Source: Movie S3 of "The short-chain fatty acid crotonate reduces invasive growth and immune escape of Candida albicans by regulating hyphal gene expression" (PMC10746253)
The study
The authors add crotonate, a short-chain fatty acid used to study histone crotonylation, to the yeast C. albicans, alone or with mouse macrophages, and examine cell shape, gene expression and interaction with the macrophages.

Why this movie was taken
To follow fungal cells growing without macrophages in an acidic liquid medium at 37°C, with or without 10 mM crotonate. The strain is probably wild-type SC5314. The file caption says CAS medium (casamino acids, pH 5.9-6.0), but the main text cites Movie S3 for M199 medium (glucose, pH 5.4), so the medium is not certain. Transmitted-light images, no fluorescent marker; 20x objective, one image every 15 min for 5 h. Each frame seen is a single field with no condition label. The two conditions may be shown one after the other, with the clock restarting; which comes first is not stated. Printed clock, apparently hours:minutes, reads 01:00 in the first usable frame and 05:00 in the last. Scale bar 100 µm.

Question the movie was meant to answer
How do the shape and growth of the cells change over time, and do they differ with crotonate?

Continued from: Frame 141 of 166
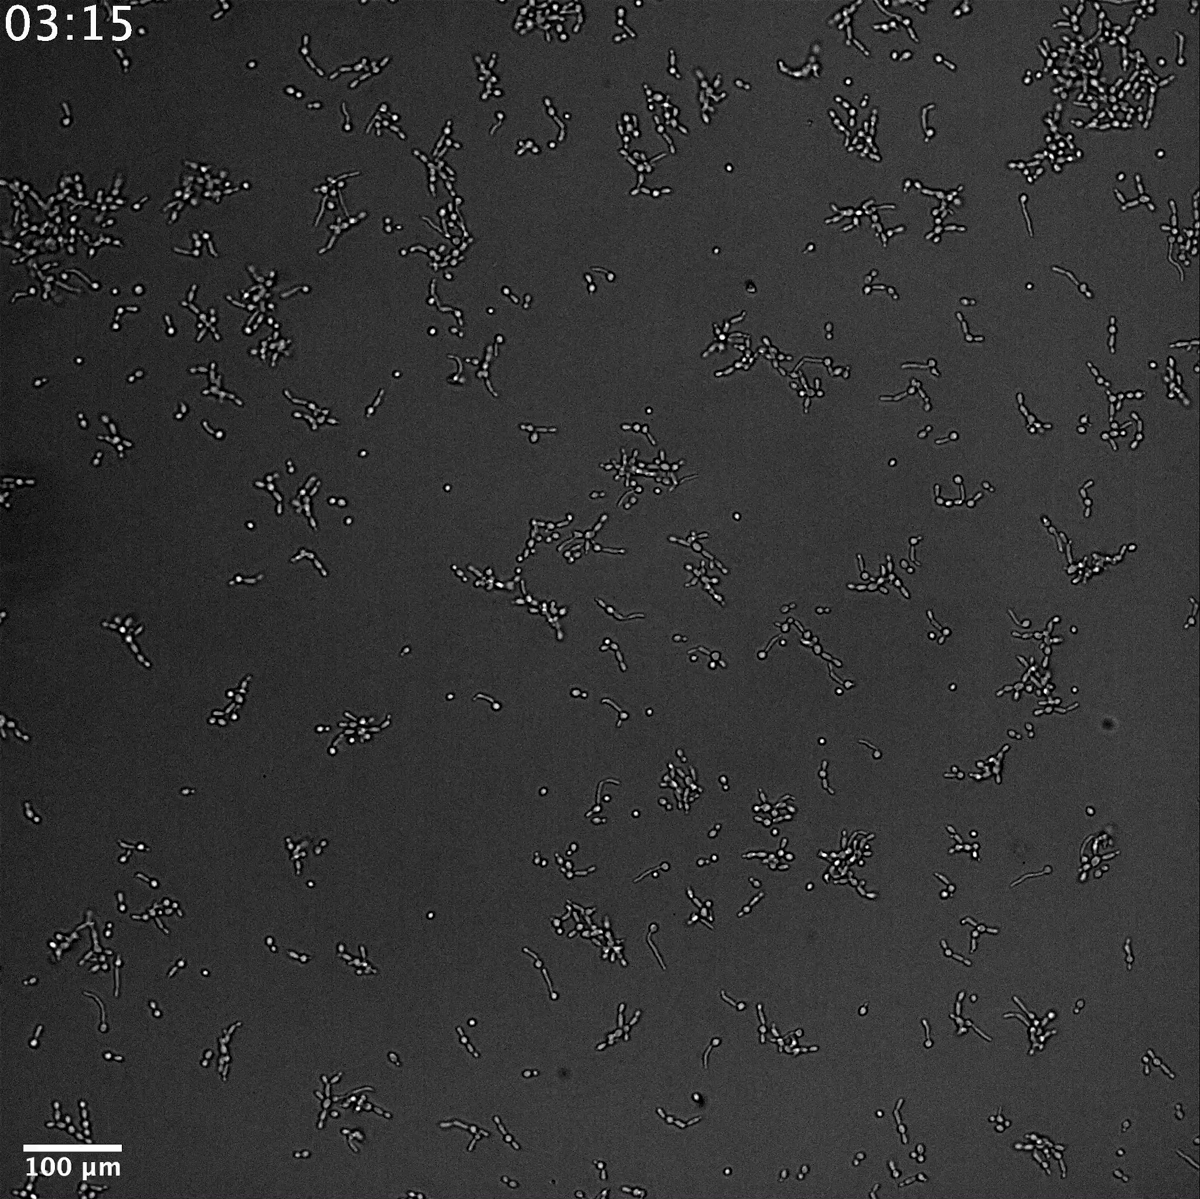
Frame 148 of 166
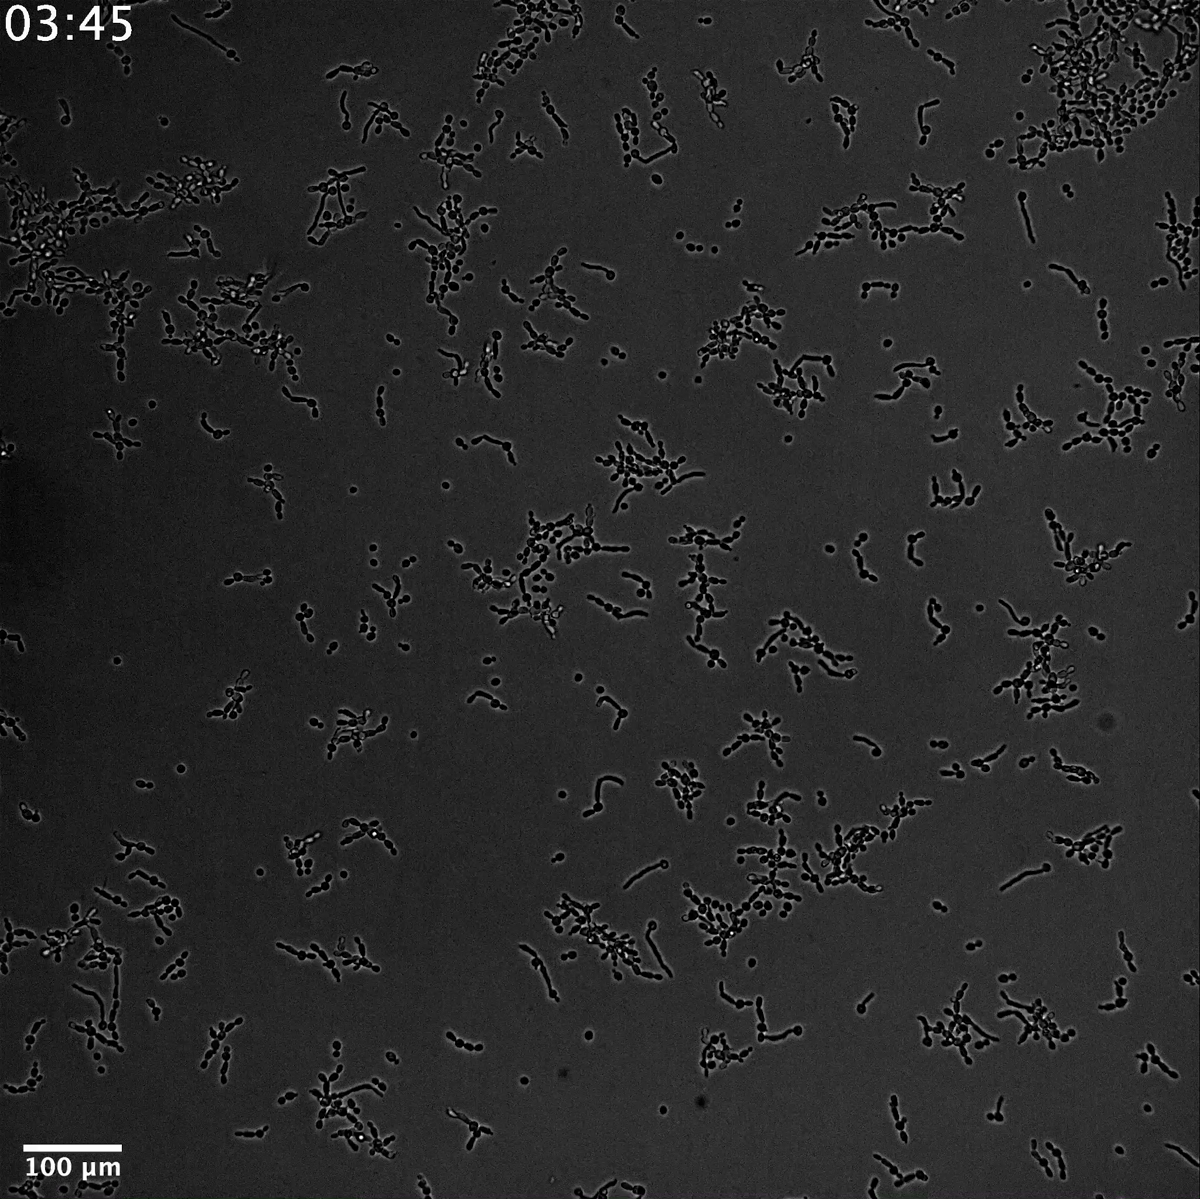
Crotonate-treated cells are splitting into two fates: some tubes keep extending as narrow filaments, while others give up that form and continue as pinched segments. Several settled mothers lengthen a narrow tube by about 10–13 µm in 30 minutes, reaching about 50–55 µm, and a tubed cell that settles at 03:30 carries one of about 70 µm. Others gain only about 3–7 µm, against 15–23 µm expected from the control.

On several short tubes that have held their place, the newest growth is now an oval beyond a neck or kink, and their mothers have pushed out a bud from the opposite side. A focus shift makes necks easier to see, but these ovals lie beyond the previous tip, so they are new growth. The cells probably began as germ tubes and then returned to budding without separating, as expected if hyphal signalling is enough to start a tube but not to maintain it. In other work, intermediate Ume6 gives pseudohyphal chains, and ume6 mutants start germ tubes but extend them poorly (PMC6463138). Growth therefore seems restrained and unstable in form rather than simply delayed.

At least two anchored round cells still have no tube. The abrupt joining of large clusters is mainly drift, not proliferation.

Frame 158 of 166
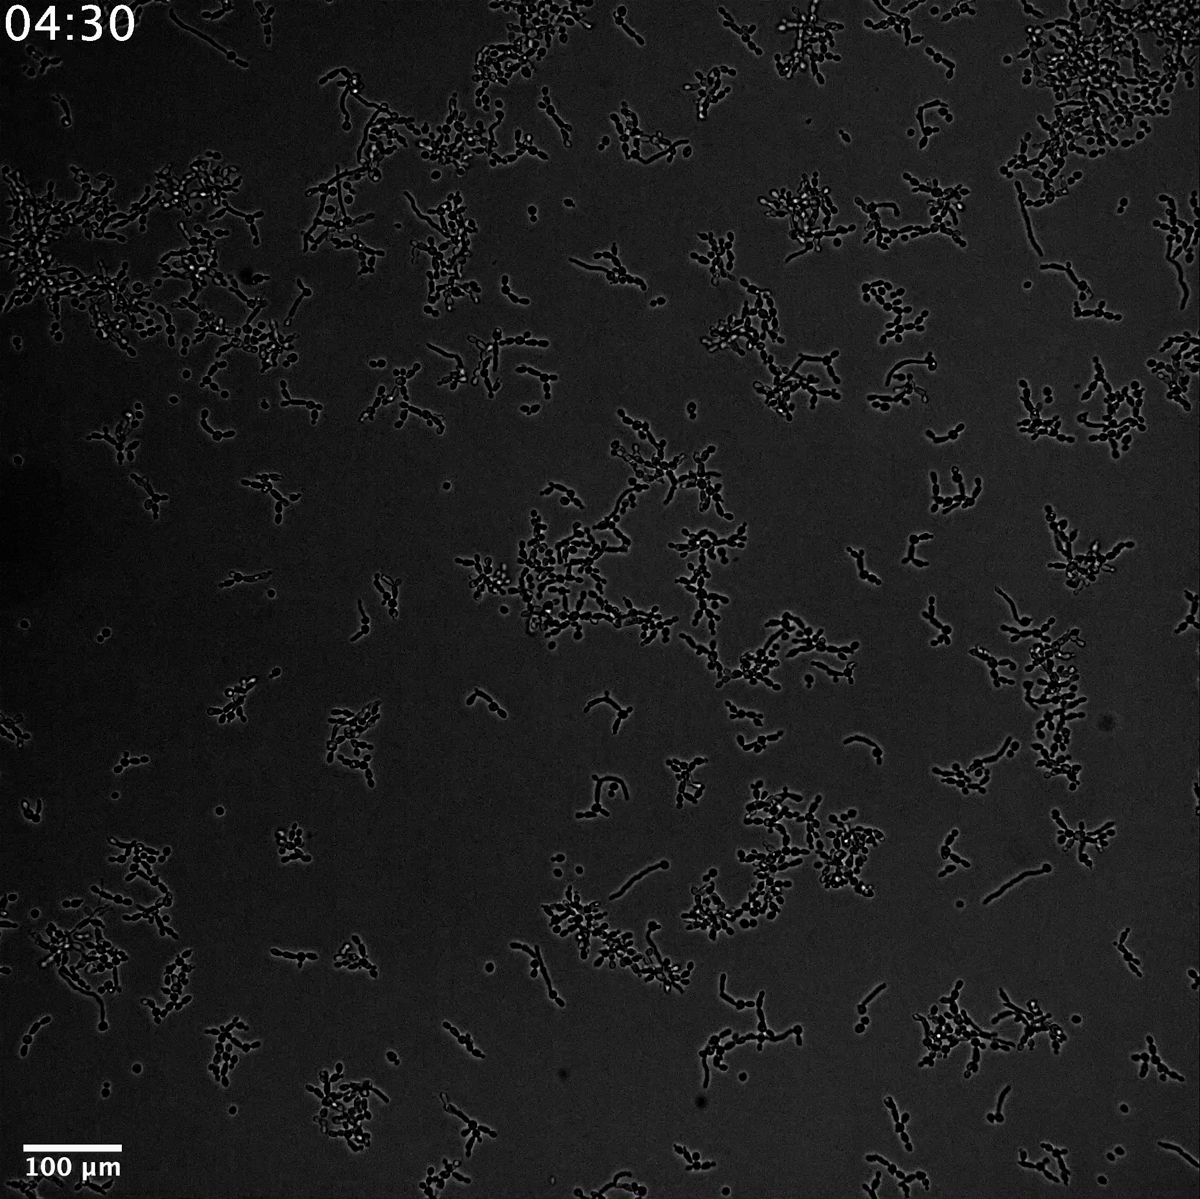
Crotonate-treated cells have kept up the modest gain in tip speed, and a few now behave much like true hyphae. In 45 minutes the best settled single tubes add about 15–22 µm (roughly 0.35–0.5 µm/min), reaching about 65–75 µm. That nears the bottom of the control range, 23–34 µm for the same time, but the control had a tube near 100 µm by 03:00. Their smooth, narrow form indicates sustained apical secretion, so these cells have probably crossed the hyphal threshold or adapted to acid stress.

More tubes are losing that form. One settled tube that had reached about 36 µm has stopped and now ends in two round cells, and a shorter one has put an oval bud beyond its tip. In other work, cells lacking EED1 also start germ tubes, fail to extend them and return to yeast growth (PMC3075580); whether crotonate acts on that maintenance step is a guess. One settled hooked filament has gained another projection, so growth is still shared among sites. At least two anchored round cells remain without tubes.

The fungus is also becoming clumped, in denser masses than the control's loose network. Some neighbouring groups meet and stay together, but a small chain touching a settled hypha at 04:15 has gone by 04:30, so contact need not mean adhesion. Drift, continued budding and incomplete separation all probably contribute; hypha-associated adhesins could help, but adhesion is not measured.

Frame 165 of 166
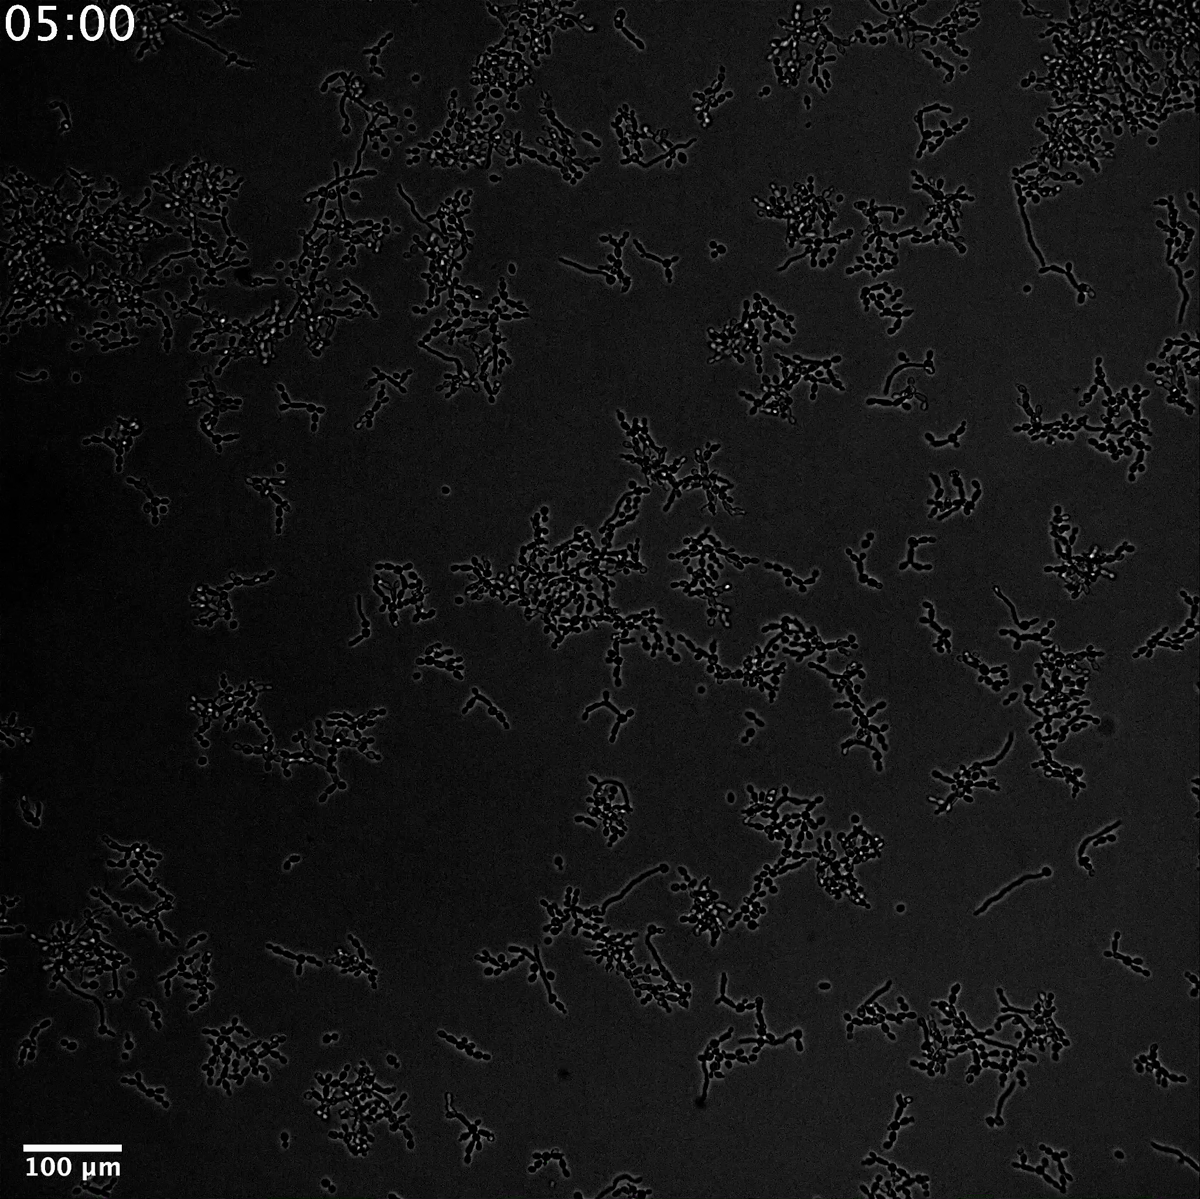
Crotonate-treated cells end the series still growing, but along a path that stays largely yeast-like and pseudohyphal. The best isolated tubes add about 10–14 µm in these 30 minutes, reaching roughly 80–85 µm; the control gained 15–23 µm per half hour. Tip growth therefore persists without catching up. Meanwhile a settled chain lengthens at its ends and enlarges a side bud, so its cells keep dividing growth among several sites without separating. One isolated group that stayed in place now has about 12 joined cells, against about 5 at 02:30, so budding without separation builds clumps as well as drift. At least two fixed round cells remain unbudded and untubed.

The endpoint is mostly bunched, pinched ovals with scattered true hyphae, against the control's long-filament network. Several of the pinched chains began as smooth tubes on single cells, so crotonate seems to weaken both the start and the maintenance of hyphal growth rather than halt growth, perhaps through acid stress, less alkalinisation of the medium, or altered hyphal gene expression; this movie cannot separate these.

Contact still need not mean adhesion: one group touching a settled chain at 04:45 has gone by 05:00.

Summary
Candida albicans builds either rounded buds or tubes, depending on whether secretion spreads over a bud or stays fixed at one tip. In the first series, 2% CAS medium without crotonate, a sizeable minority of cells already had germ tubes up to about 20 µm at 01:00. Tips then advanced steadily, mostly at 0.5–0.75 µm/min, with the longest near 100 µm by 03:00. More cells joined, some mothers opened second tips, side branches appeared after 03:00, and by 05:00 long hyphae formed a loose network with some round cells left among them.

With 10 mM crotonate, cells at 01:00–01:15 were mostly ovals and budded pairs with few short tubes. Tubes appeared late and unevenly, and many groups grew as chains with pinched junctions. From about 03:00, many settled tubes also stopped growing as smooth tubes and continued as necked ovals, while their mothers budded from the other side. The longest single tubes were about 35 µm at 02:45 and 80–85 µm at 05:00. By then, clumps of joined ovals dominated, with scattered true hyphae. The fungus kept growing, but most cells did not sustain a single growing tip.

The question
Shape changes over time in both series, and it differs with crotonate. The movie answers this clearly for shape but only partly for growth. Frames 28 and 111, both at 01:00, show the early contrast. Frames 81 and 165, both at 05:00, show the endpoint: a hyphal network against pinched, clumped chains. Frame 135 shows the mixed intermediate state, and frame 148 the tubes turning into necked segments. The companion movie in Medium 199 at pH 5.4 ends with the same contrast, so the effect is not confined to casamino acids.

Tip speed was usually lower with crotonate: the best tubes reached 0.35–0.5 µm/min, near the bottom of the control range. Total growth cannot be compared because cells drift and clusters overlap. Each condition carries its own title card but is one field, and no signalling, pH or histone mark is visible.

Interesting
First, crotonate seems to destabilise hyphae as well as delay them. Of 19 settled single-cell tubes followed from about 02:45, chosen because they stayed in view, 9 ended as pinched chains and 10 stayed smooth (frames 135 and 165). Starting and maintaining a hypha may need different levels of signalling: in other work, ume6 mutants start germ tubes but extend them poorly (PMC6463138), and cells lacking EED1 return to yeast growth (PMC3075580). Confidence in the shape change is high, in its cause low. Following septin and nuclear markers with a UME6 reporter, or forcing UME6 expression under crotonate, would test this.

Second, crotonate-treated cells stay joined in large clumps although many remain oval (frame 165). At least one isolated group grew in place from about 5 to 12 cells. Daughters may fail to separate, perhaps through reduced Ace2-dependent chitinase or glucanase activity, or cells may adhere to one another, although some touching groups part again. The clumping is clear but its cause is not. Chitin staining, gentle sonication, chitinase treatment and adhesin mutants could distinguish these.

Third, round cells persist beside control hyphae at 05:00 (frame 81). They may be non-responders or yeast budded from hyphae: one settled pair stayed unchanged from 02:00 to 05:00, while another formed a tube only after 03:00. Confidence in their persistence is high, but in the origin of most of them low. Immobilised single-cell lineage tracking with a hyphal-gene reporter such as HWP1 would resolve this.

